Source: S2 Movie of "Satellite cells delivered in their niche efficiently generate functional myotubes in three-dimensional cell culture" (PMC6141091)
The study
The authors embed mouse or human muscle cells in collagen I, fibrin or PEG-fibrinogen gels and compare how the cells behave. Collagen and fibrin gels are cast between two flexible silicone posts that mimic tendons and put the gel under tension.

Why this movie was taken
It shows a gel of plain fibrin; a companion movie shows fibrin with 10% Matrigel. Satellite cells from the EDL muscle of adult C57BL10 mice were first expanded on Matrigel, then embedded in fibrin (about 500,000 cells per 100 µl gel), kept 4 days in proliferation medium and 2 days in differentiation medium. No fluorescent marker or stain is mentioned; the images look like transmitted light. There are no panels; the first frame is a close view of the gel, the last a wider view with the gel between the two posts. Gels are about 8.5 mm long and 1-2 mm in diameter after polymerisation. Frame interval, playback speed and scale bar are not given.

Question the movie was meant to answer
Does the cell-containing fibrin gel show any spontaneous contraction at this stage of culture?

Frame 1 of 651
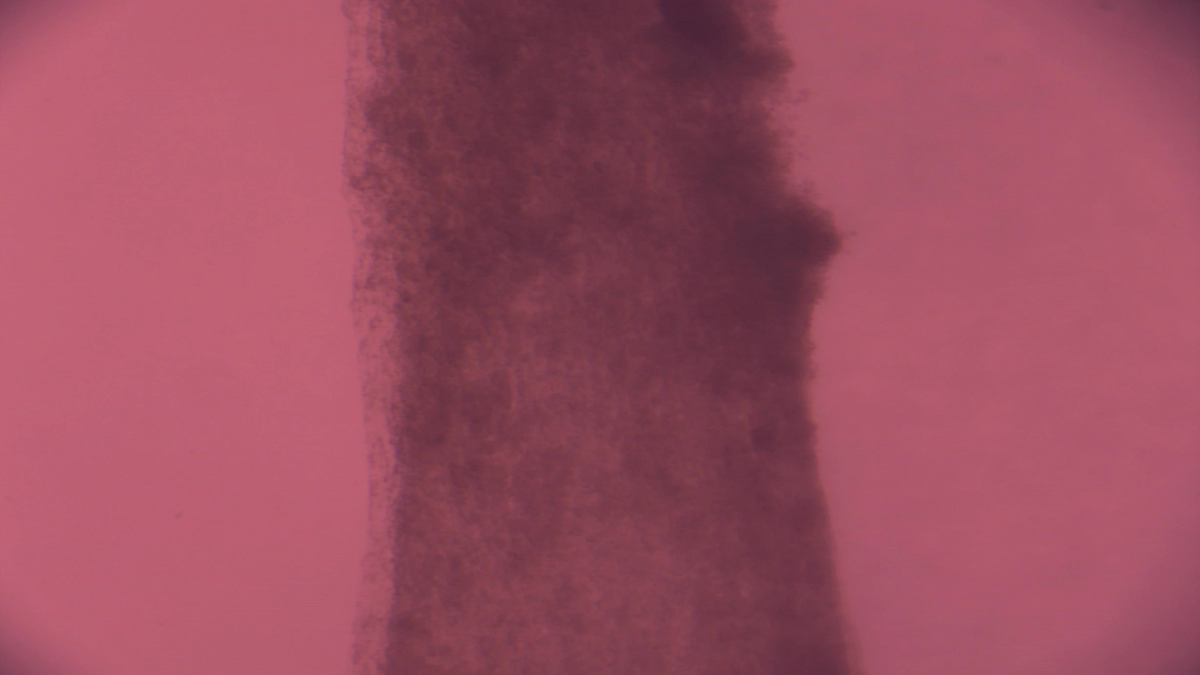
Satellite cells, the stem cells of adult muscle, have had four days to multiply in this fibrin gel and two days in differentiation medium, which normally drives myoblasts to leave the cell cycle, fuse into multinucleated myotubes and begin building sarcomeres. The cells hold the fibrin through integrins and pull on it; because the two posts resist, tension runs along the gel's long axis, and in other engineered muscles this tension aligns the myotubes. Once a myotube has excitable membrane, calcium release and working sarcomeres, it can fire and twitch without a nerve. The movie asks whether any have reached that point, and whether their force moves the matrix.

The gel is intact and densely populated: cells and matrix absorb and scatter so much transmitted light that its core is nearly opaque, and individual cells show only as dark specks in the thinner margin. A faint lengthwise grain there and in the core fits alignment along the tension axis, though single myotubes cannot be resolved. Dark masses bulging from the opposite margin are probably cell clumps or locally compacted gel. Fusion is therefore inferred from the culture schedule, and one still frame cannot tell a resting gel from a twitching one.

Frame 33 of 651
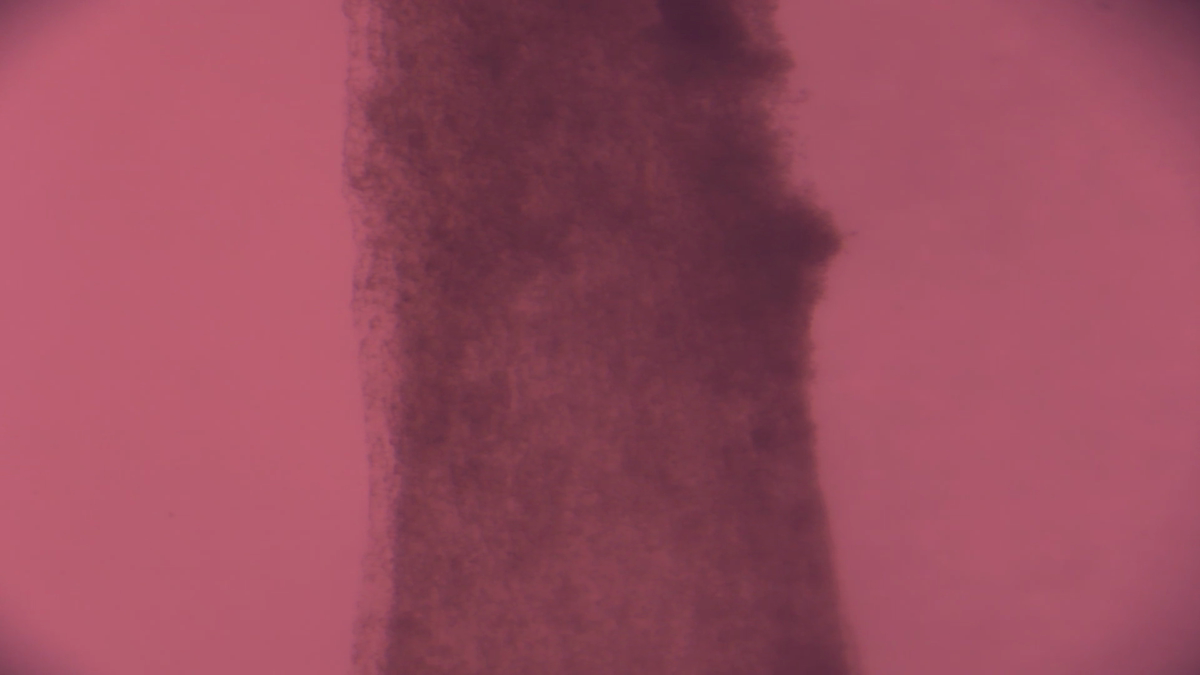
The gel stays mechanically quiet over this interval: neither margin shifts, the dark masses keep their position and outline, and the specks and lengthwise grain inside do not slide or shorten relative to one another. A slight overall change in brightness comes without displacement, so it does not indicate contraction.

Stillness does not mean the cells exert no force. Their actomyosin may be pulling steadily on the fibrin, in balance with the posts, and constant tension produces no movement. What is missing is a transient shortening and relaxation, the sign of a calcium-triggered twitch strong enough to move the matrix. Myotubes may not yet have working sarcomeres or coupled calcium release after two days of differentiation, may be silent, or may twitch too weakly or too deep in the opaque core to be seen. The stretch is also probably short: at ordinary video rate it would last about a second, and spontaneous twitches in cultured myotubes can be further apart than that.

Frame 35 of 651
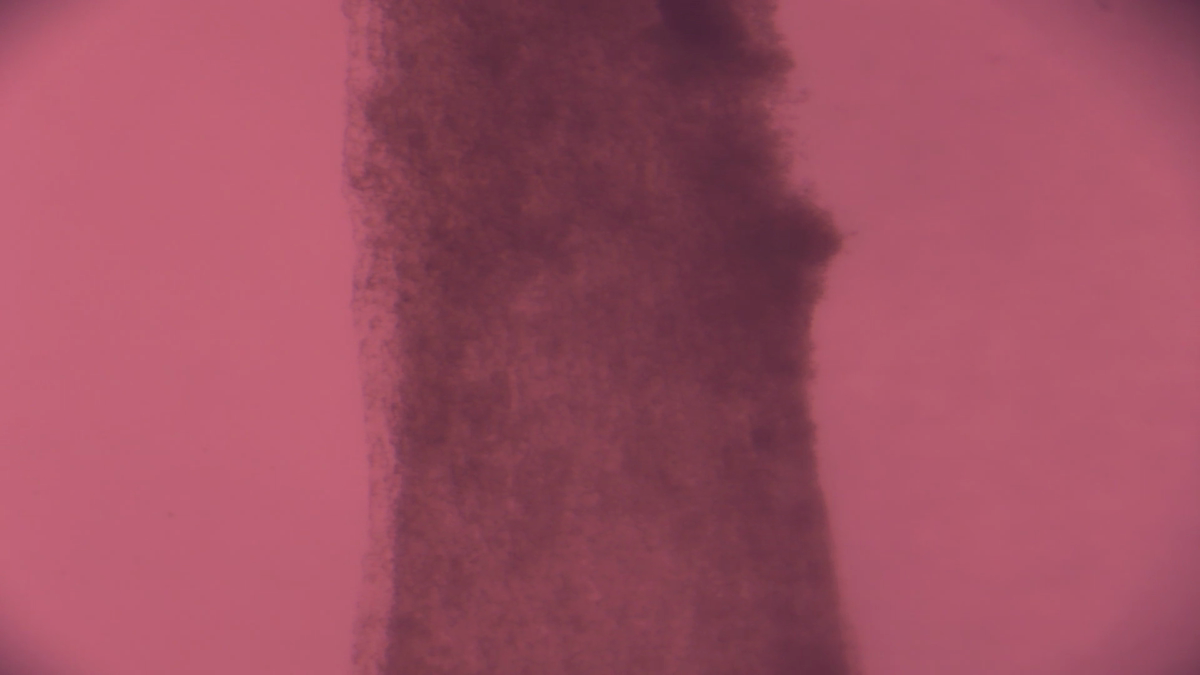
The muscle cells produce no visible twitch here. The dark masses on the irregular margin, the small dark spot just inside that margin and the pale lengthwise streaks in the core all keep their spacing, so the fibrin is neither shortened along its axis nor pulled in locally. The whole field brightens slightly without displacement, including the cell-free medium, so this is a change in exposure or lighting and not cell movement.

This adds little to the earlier evidence of quiescence. Two frames probably span less than a tenth of a second, roughly the time a myotube twitch needs to develop, so they could catch the onset of a contraction but say nothing about how often the cells fire. Immature or silent myotubes, or force too weak to move the matrix, remain equally possible, and steady tension against the posts would look the same.

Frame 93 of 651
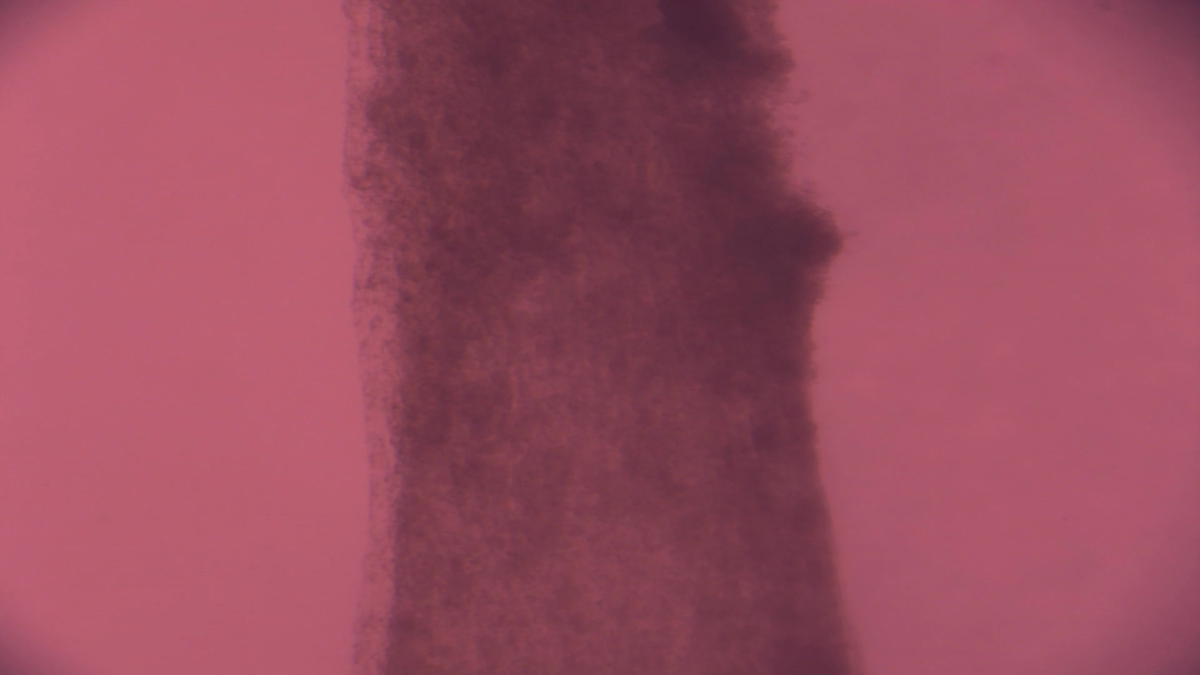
The gel stays at mechanical rest: the pale streaks in the core, the dark spot inside the irregular margin and the bulging masses all keep their spacing, and neither edge draws inward. No fast twitch appears, and neither does a slow sustained shortening, so any steady pull by the cells remains balanced by the posts and matrix.

Mature skeletal muscle fibres, unlike heart cells, are not electrically coupled to one another. Without a nerve or an outside stimulus, spontaneously firing myotubes would therefore probably twitch singly or in small groups, tugging on local patches of fibrin rather than shortening the whole gel. No such local tug is visible in the core or in the thinner margin, where it should be easiest to see. The quiet period now probably spans about three seconds at ordinary video rate, which makes frequent, strong twitching unlikely here, but rare, very brief or weak twitches could still be missed.

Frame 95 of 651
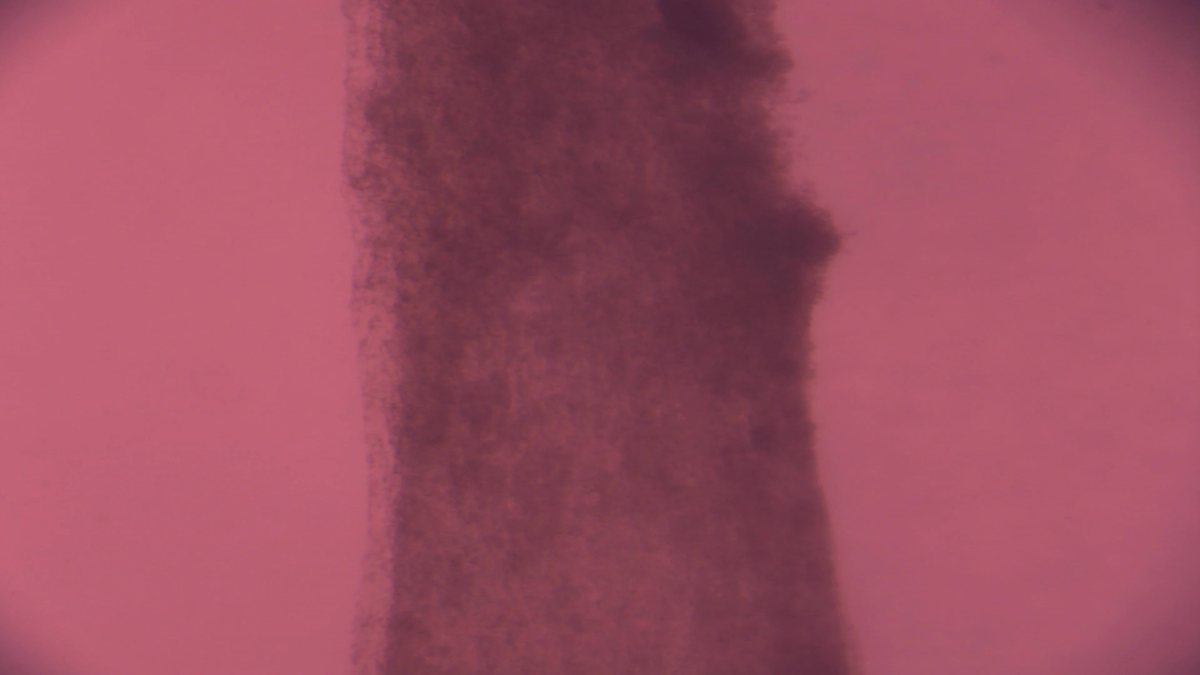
The muscle cells still produce no visible twitch. The lengthwise pale streak in the core, the mottling around it and the speckled thin margin keep their spacing, and the bulging masses hold their outline. The whole visible segment does jump sideways by about 0.3% of the gel's width, but both margins and the core move the same way by the same amount and nothing moves lengthwise. That is a small jolt of the dish or camera; a twitch should shorten the segment or draw its landmarks together. The field also brightens, which is an image effect.

Two frames are too brief to say more about how often the cells fire. They show only that no contraction large enough to move the matrix was under way at this moment, neither a local tug by one myotube nor a pull on the whole gel. Myotubes that are immature, electrically silent or too weak to deform the fibrin remain equally possible, and steady tension against the posts would look the same.

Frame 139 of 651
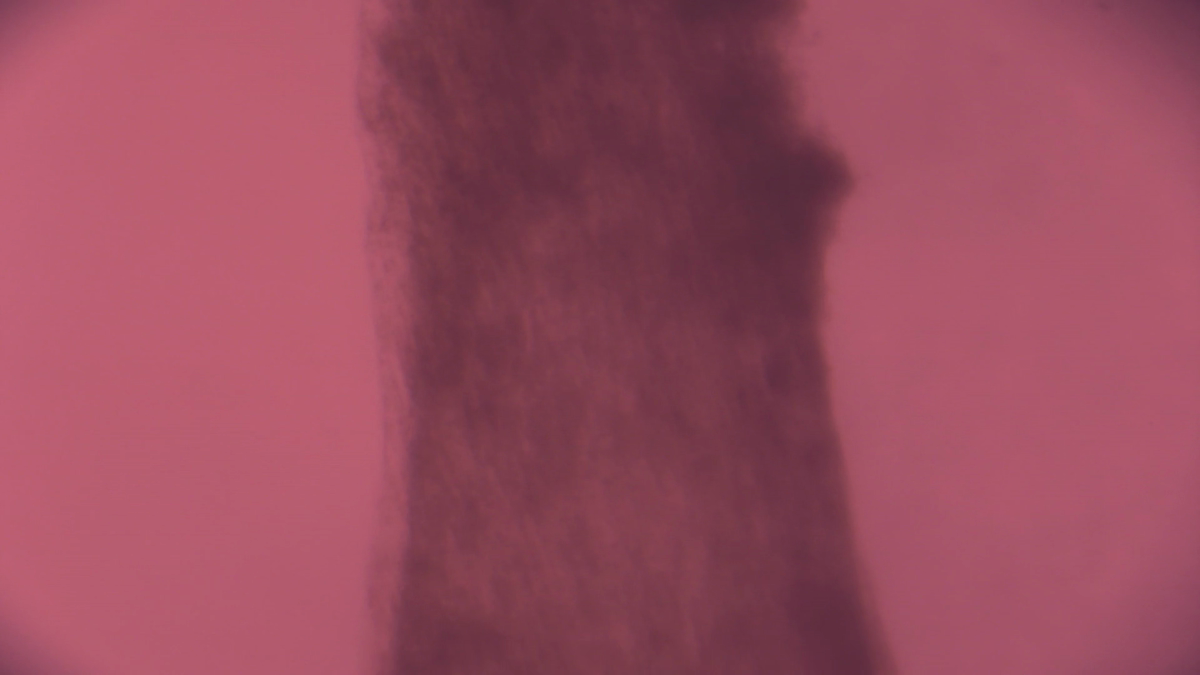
The muscle cells remain mechanically quiet for most of this interval, then the whole visible stretch of gel moves at its very end. This is probably the observer moving the dish rather than a contraction: the bulging mass, the dark spot inside the irregular margin and the gel edges all travel the same distance lengthwise with a small sideways drift, while their spacing and the gel's width at matching points stay essentially unchanged. A myotube twitch should instead bring nearby landmarks together or distort the matrix locally. Contraction elsewhere could in principle drag this segment along as a block, but nothing here shows the strain expected from that, and a return to the starting position has not been seen.

The stronger lengthwise streaks are motion blur, so they should not be read as newly aligned myotubes. The still period before the shift extends the evidence against frequent, strong twitching, without excluding rare or weak contractions.

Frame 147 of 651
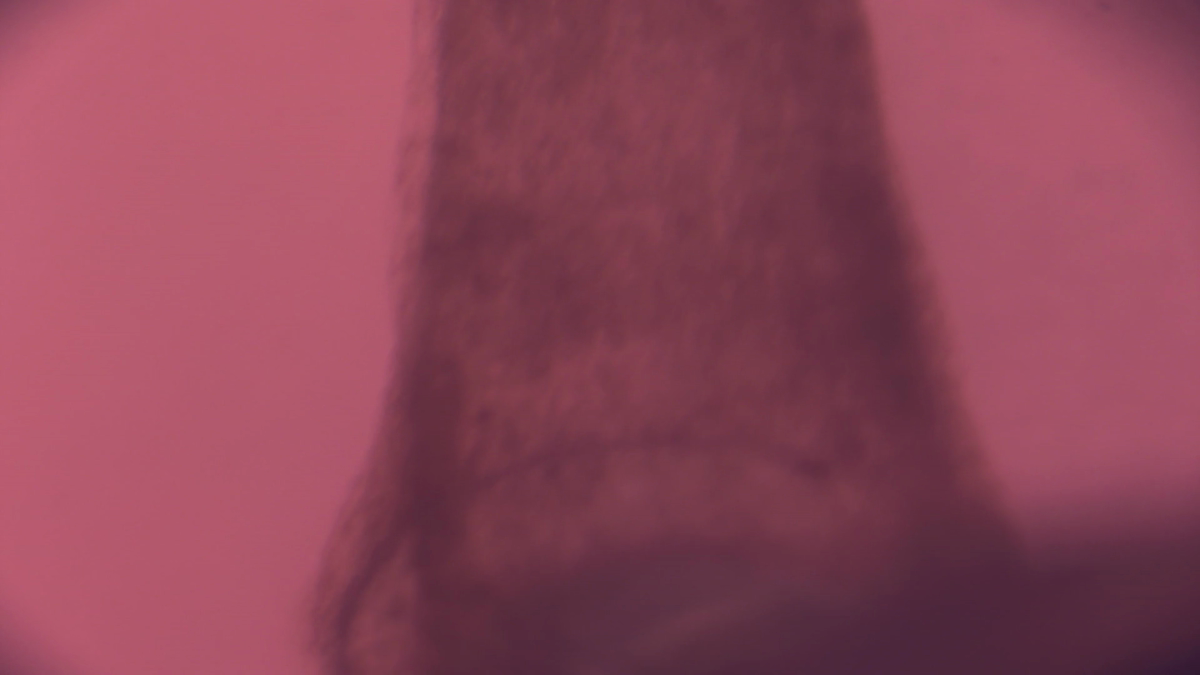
The muscle cells show no contraction here; the observer is moving the field along the gel to one of its anchored ends. In a fraction of a second the landmarks travel nearly a full gel width in one direction, without rebounding or crowding together. That supports the earlier reading of the shift as dish movement, since a twitch would shorten the gel and then let it relax.

The gel broadens toward a dark, out-of-focus structure, probably the silicone post or its base, while a thin curved strand splays from one margin. This flare fits a gel compacted by cell traction: in other post-anchored cultures, cells draw the free span narrower while the anchor holds the end wide. The mould's shape or the way the gel wraps the post could contribute. The arched line across the end may be a fold or the post's edge. Once the field settles, this attachment will be a useful place to look for a whole-gel twitch, which should tug on the flexible post.

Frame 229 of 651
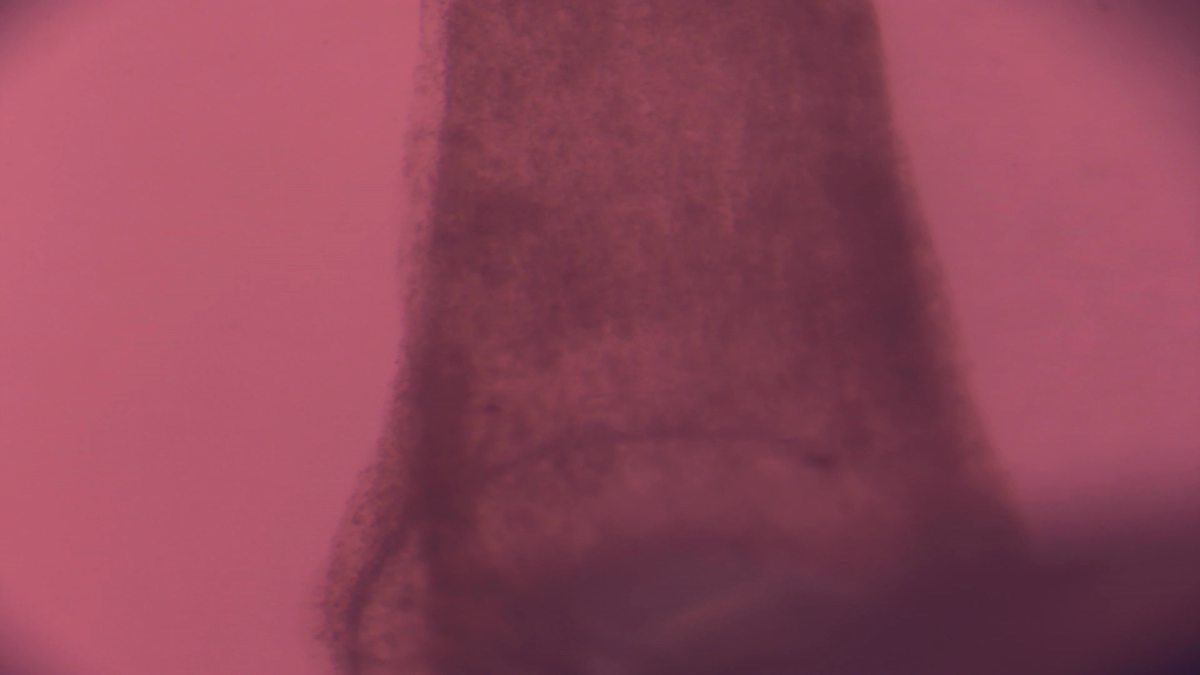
The muscle cells remain mechanically quiet at the anchored end too. After a small final settling of the field, the arched line, the dark point at its end, the splayed strand and both flared margins hold their spacing for the rest of the interval, probably two to three seconds at ordinary video rate. A synchronous contraction should draw the gel end and flexible post toward the middle and then release them. Neither happens, although the out-of-focus post could hide slight bending, and a stiff post would barely move under weak force.

With motion blur gone, the core looks mottled and granular, with only short, faint lengthwise streaks, so this end offers little support for well-aligned myotubes. The thin margin is peppered with small dark specks, probably rounded or unfused cells, though debris is possible. Incomplete fusion or sarcomere assembly could explain the quiet, but the opaque core may conceal myotubes, and silent mature ones would look the same.

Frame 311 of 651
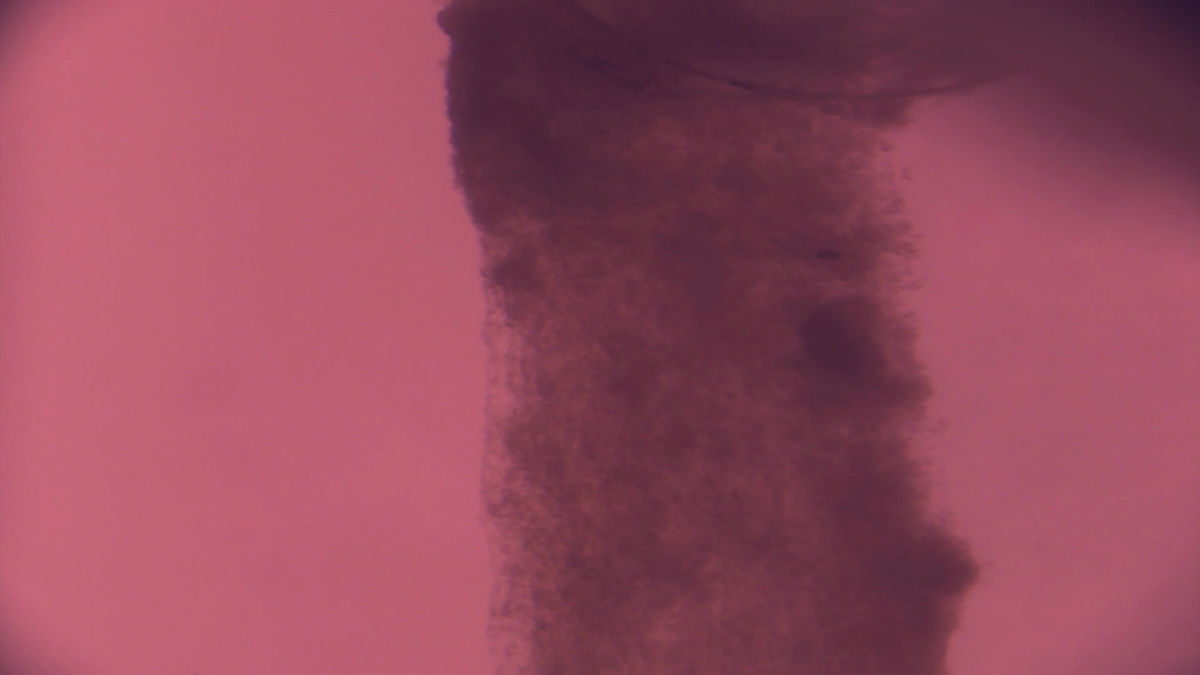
The muscle cells show no contraction at either anchored end. The first attachment stays still for about another second at ordinary video rate, and then the observer sweeps along the gel to the other post. There, the post's edge, the dark mass inside the ragged margin and the bulging mass shift together by small amounts, keeping their spacing, which fits dish adjustment. A twitch should pull gel and post toward the middle and release them, or distort one patch.

This end hardly flares, so compaction by cell traction does not by itself explain the wide first end; mould shape or how the gel wraps the post probably matters too. Dense patches probably mark uneven cell clustering or compacted fibrin, and the fringed margin may be protruding cells or matrix fibres. The core is granular, without clear lengthwise bundles, so aligned myotubes remain unsupported here, though its opacity could hide them. About a second of stillness cannot exclude rare or weak twitches.

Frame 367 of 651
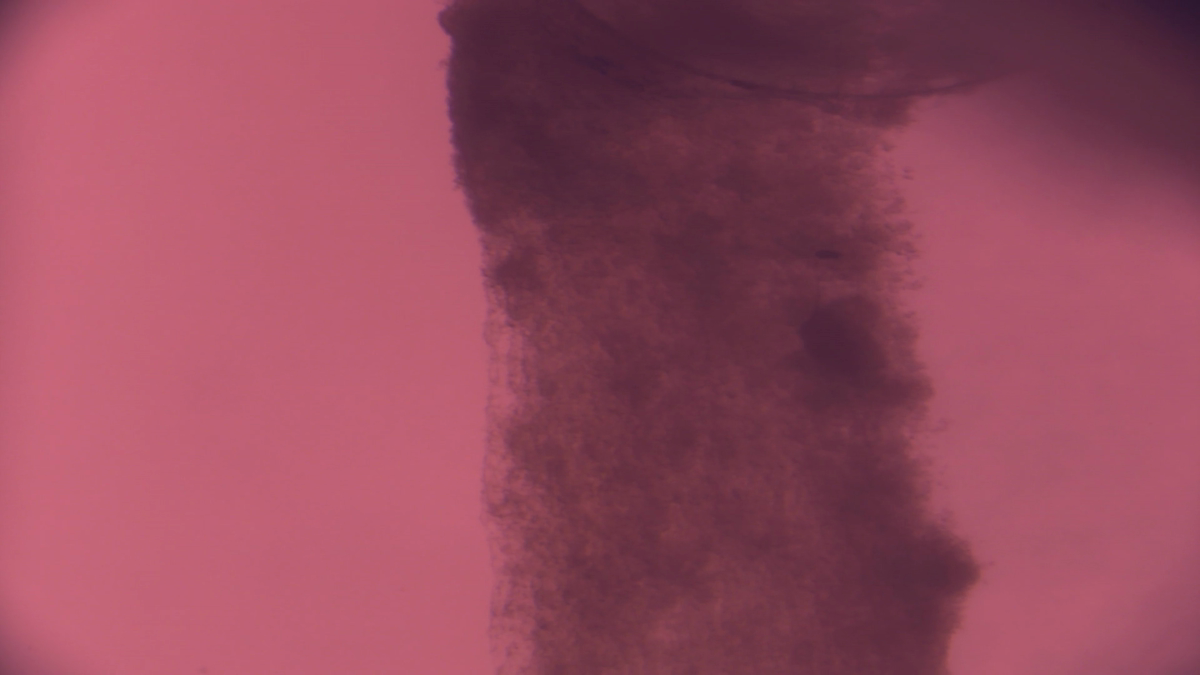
The muscle cells stay mechanically quiet at the second anchored end, now with no deliberate dish movement to confuse the reading. The post's edge, the dark mass inside the ragged margin, the bulge below it and even the fine fringe between them keep their spacing throughout the interval to about a tenth of a percent of the gel's width, so there is neither a pull on the post nor a local tug. The whole field trembles slightly, but everything in it moves together. The fringe is informative because thin, weakly restrained matrix should yield to less force than the dense core.

Both attachments have now been watched at rest, this one for probably about two more seconds at ordinary video rate. That weakens the case for frequent, coordinated contraction, though weak or rare twitches, or ones buried in the opaque core, are still possible, and silent or immature myotubes cannot be told apart. The thin smooth margin shows faint lengthwise rows of specks, possibly cells lined up along the tension axis; this is slight support for alignment at the surface, not evidence of fusion.

